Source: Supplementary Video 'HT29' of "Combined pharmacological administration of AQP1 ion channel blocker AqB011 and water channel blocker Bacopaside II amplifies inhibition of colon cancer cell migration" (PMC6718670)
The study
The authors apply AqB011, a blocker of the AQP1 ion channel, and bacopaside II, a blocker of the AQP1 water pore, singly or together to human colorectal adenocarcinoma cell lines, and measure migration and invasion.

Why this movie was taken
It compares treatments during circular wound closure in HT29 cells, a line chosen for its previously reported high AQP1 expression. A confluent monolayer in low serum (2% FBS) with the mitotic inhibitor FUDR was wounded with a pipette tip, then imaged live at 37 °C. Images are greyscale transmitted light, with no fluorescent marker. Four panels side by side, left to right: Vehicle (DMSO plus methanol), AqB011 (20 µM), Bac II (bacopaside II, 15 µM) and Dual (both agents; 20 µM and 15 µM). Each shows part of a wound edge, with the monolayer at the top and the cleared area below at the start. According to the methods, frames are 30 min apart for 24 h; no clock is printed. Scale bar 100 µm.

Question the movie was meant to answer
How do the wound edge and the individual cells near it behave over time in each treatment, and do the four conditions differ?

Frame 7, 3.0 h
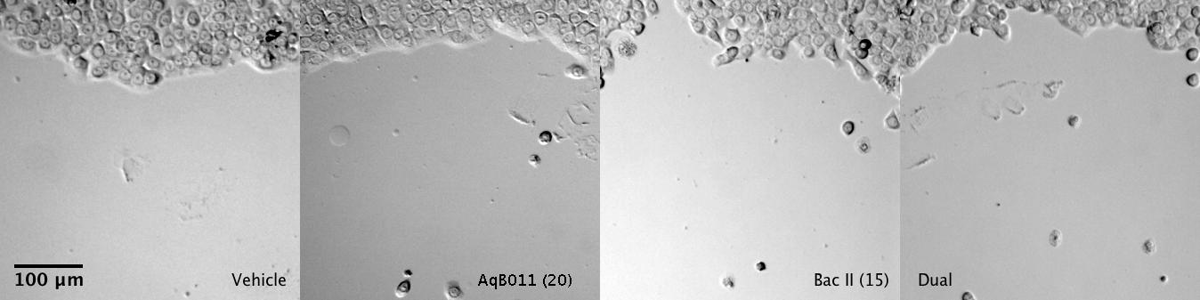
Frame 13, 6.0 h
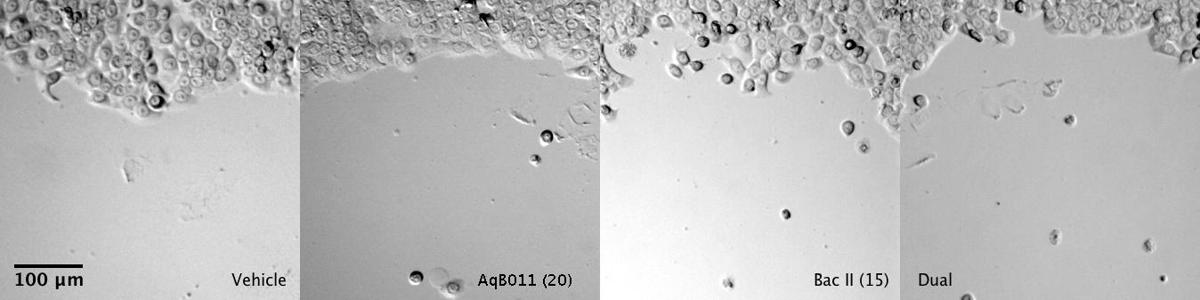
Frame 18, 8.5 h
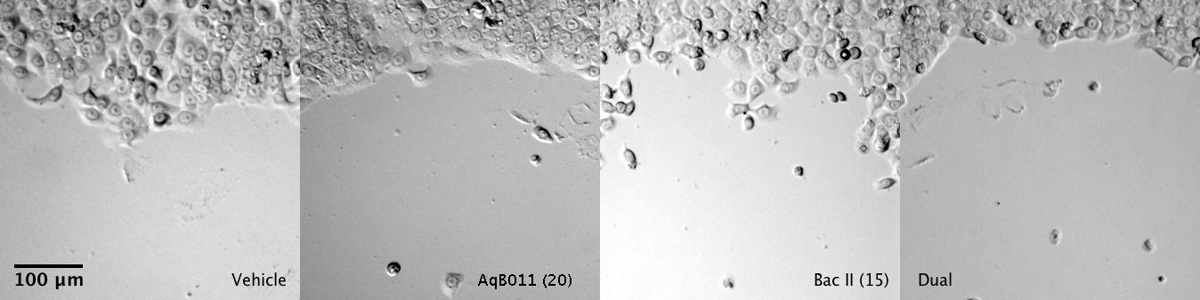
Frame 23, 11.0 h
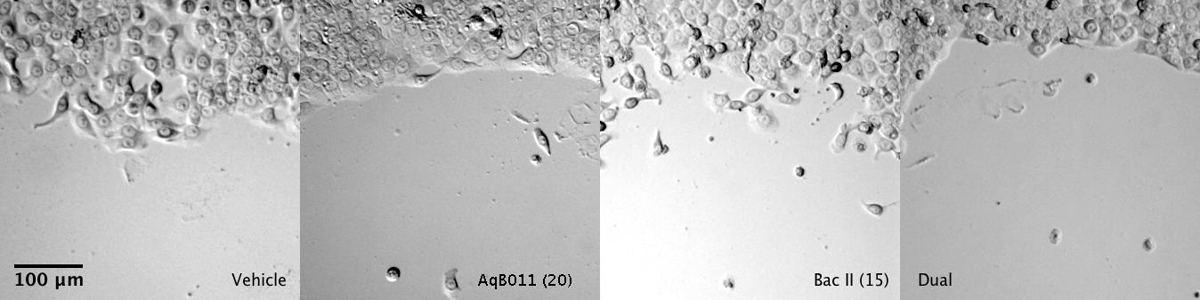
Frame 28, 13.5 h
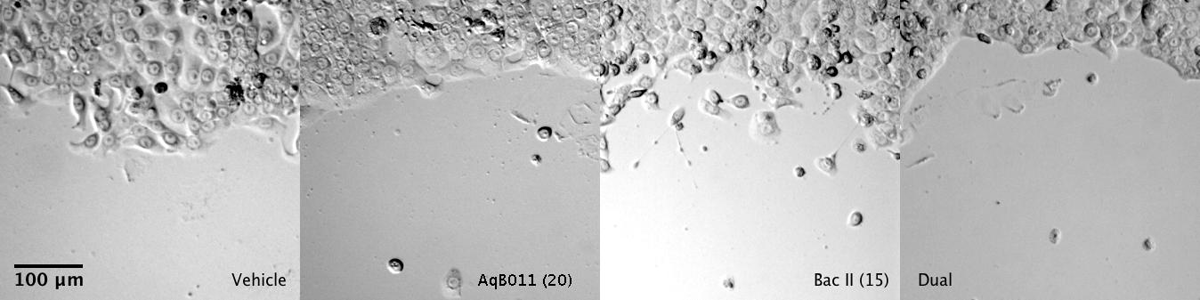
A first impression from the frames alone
The vehicle sheet loosens from about 4 h while the similarly starting AqB011 sheet stays packed. Seen: both sheets start flat, tight and smooth-edged. From about 4 to 6 h vehicle cells become individually outlined, enlarge and part well behind the border, and the margin then advances as a wedge with openings behind it. AqB011 cells stay tightly packed and creep forward as one straight front, although border lamellae still form. Known: epithelial sheets can switch from a solid-like (jammed) to a fluid-like state after wounding, driven by cell spreading and traction. Inference: AqB011 may act less on protrusion than on the sheet's switch to a looser, larger-celled state, for example through cell volume or ion balance. These two panels have the best-matched starts, so this comparison is cleaner than those with Bac II or Dual. It is still one field each, and starting density may differ.

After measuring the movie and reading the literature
Untreated sheet stretches more than AqB011 sheet
In one untreated wound, cells near the edge spread apart to about twice their original area within 9 hours, while in one wound treated with AqB011 the average was 1.4 times; part of the treated sheet spread as much as the untreated one, so a drug effect is not shown.

What could not be tested comes first. There is one vehicle and one AqB011 field, so no drug effect can be established; nothing in the movie measures AQP1, volume or traction. The test that matters most, stretch at equal edge advance, came out split: of four strips per field compared once the edge had advanced at least 45 um, two AqB011 strips stretched less than every vehicle strip, one fell within their range and one exceeded them all.

What is seen: from similar densities, neighbouring vehicle cells moved apart to about 2.1 times their starting area by 9 h; AqB011 averaged 1.4, bacopaside II 1.36, dual 1.19. Affine fits give the same order for vehicle and AqB011, and synthetic stretches are recovered. All 3 vehicle thirds stretched at least 1.75-fold; 1 of 3 AqB011 thirds did.

The first reading needs correction. Stretch begins in the first 1.5 h, not at 4 h, and runs towards the wound. 'Stays packed' is not secure: manual counts at 12 h are equal, automatic counts differ by about 20%. Visible outlining is partly a contrast difference. Disordered motion is larger in vehicle in micrometres but not per distance moved, so a solid-to-fluid switch is not supported. Inflow from behind supplies about half the advance in both sheets, and edge-to-inner speed ratios at 3-6 h are alike: the AqB011 sheet looks largely like a slower version of vehicle. The field-average gap at about 66 um advance (1.78 versus 1.37) points the other way, but is uneven.

AQP1 is not implicated. Bacopaside II and dual sheets also stretch little; SW480 shows the same direction, weakly; and AQP1 knockdown alone left vehicle closure unchanged in Fig 5B. Lamella width overlaps between panels, yet the paper finds AqB011 simplifies edge cells, so protrusion remains a possible source.

The source paper reports slower closure and shorter tracks, and prints the open vehicle and packed AqB011 sheets in Fig 6A without measuring them. Dependence of non-dividing sheet speed on density and lamellipodia is known, and sodium entry affects endothelial sheets, though its removal opened gaps. What remains new is a stretch measurement from a single pair of fields: an unreplicated case of a known kind.

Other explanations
1. Position or well difference unrelated to drug (about 35%). For: one field each; one of 3 AqB011 thirds, and one of 4 strips, stretched as much as vehicle; vehicle's own strips range 1.22-1.75 at 45 um. Against: similar starting densities; Fig 6A also shows a packed AqB011 sheet in what looks by eye like another field.
2. AqB011 blocks a switch to a looser, larger-celled state through AQP1 ion flux or volume (about 8%). For: lamella widths overlap; field-average gap at equal advance. Against: strip test is split; relative rearrangement no higher in vehicle; manual density equal at 12 h; Bac II and Dual also stretch little; SW480, low in membrane AQP1, shows the same direction (weak); AQP1 knockdown alone did not alter vehicle closure in Fig 5B; AqB011 reduced cell complexity at the front in Fig 9C.
3. Optical or tracking bias (about 7%). For: relief differs; only 21 of 42 AqB011 nuclei were tracked in the first window; density methods disagree. Against: synthetic control passes, and affine and triangle strain agree in sign.
4. Proliferation: unlikely, FUDR in all wells.

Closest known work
Nearest opened: PMC6718670, the source: same cells, drug and movie. It reports slower closure, shorter tracks and smaller protrusions and prints the packed/open contrast in Fig 6A. Left as new: a number for the stretch behind the edge, from one field per condition.
PMC5990758 (opened, passages): non-dividing MDCK sheets; bulk speed depends on density and lamellipodia, and stretch feeds back on polarity. Same: stretch and speed linked. Differs: cells, no AQP1 drug.
PMC8064576 (opened, abstract and passages): removing sodium slows endothelial closure and opens gaps; blocking sodium channels with amiloride or benzamil also slows it. Same: cation entry affects collective advance. Differs: loosening, the opposite of AqB011 here.
PMC2701997 (opened, passages): AQP1 silencing disturbs actin via Lin7/beta-catenin. Same: AQP1 and migration. Differs: silencing, no sheet measurement.
PMC7591531 (abstract opening only): MDCK front cells elongate and pull harder than those behind. PMC4765103 (abstract opening only): AqB013, another compound, restricts colon cancer cell migration.

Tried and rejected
First sheet masks included debris in the AqB011 panel and gave a false starting density and roughness; debris was then masked, though some still inflates the margin at the right (strip 3). Template matching without a mask gave background false nuclei. Nearest-neighbour distance and Voronoi spread did not separate the panels. Pair-separation ratios with a cut-off are biased upwards and were replaced by affine and triangle strain. Whole-field affine strain (AqB011 about 1.03 by frame 19) hid the stretched middle, so triangle and strip values are given. My earlier statement that AqB011 edge and inner rows move at more similar speeds than in vehicle is withdrawn: the ratios at 3-6 h are alike. The Bac II comparison at equal advance is dropped because its mask includes dispersed cells. SW480 is weak.

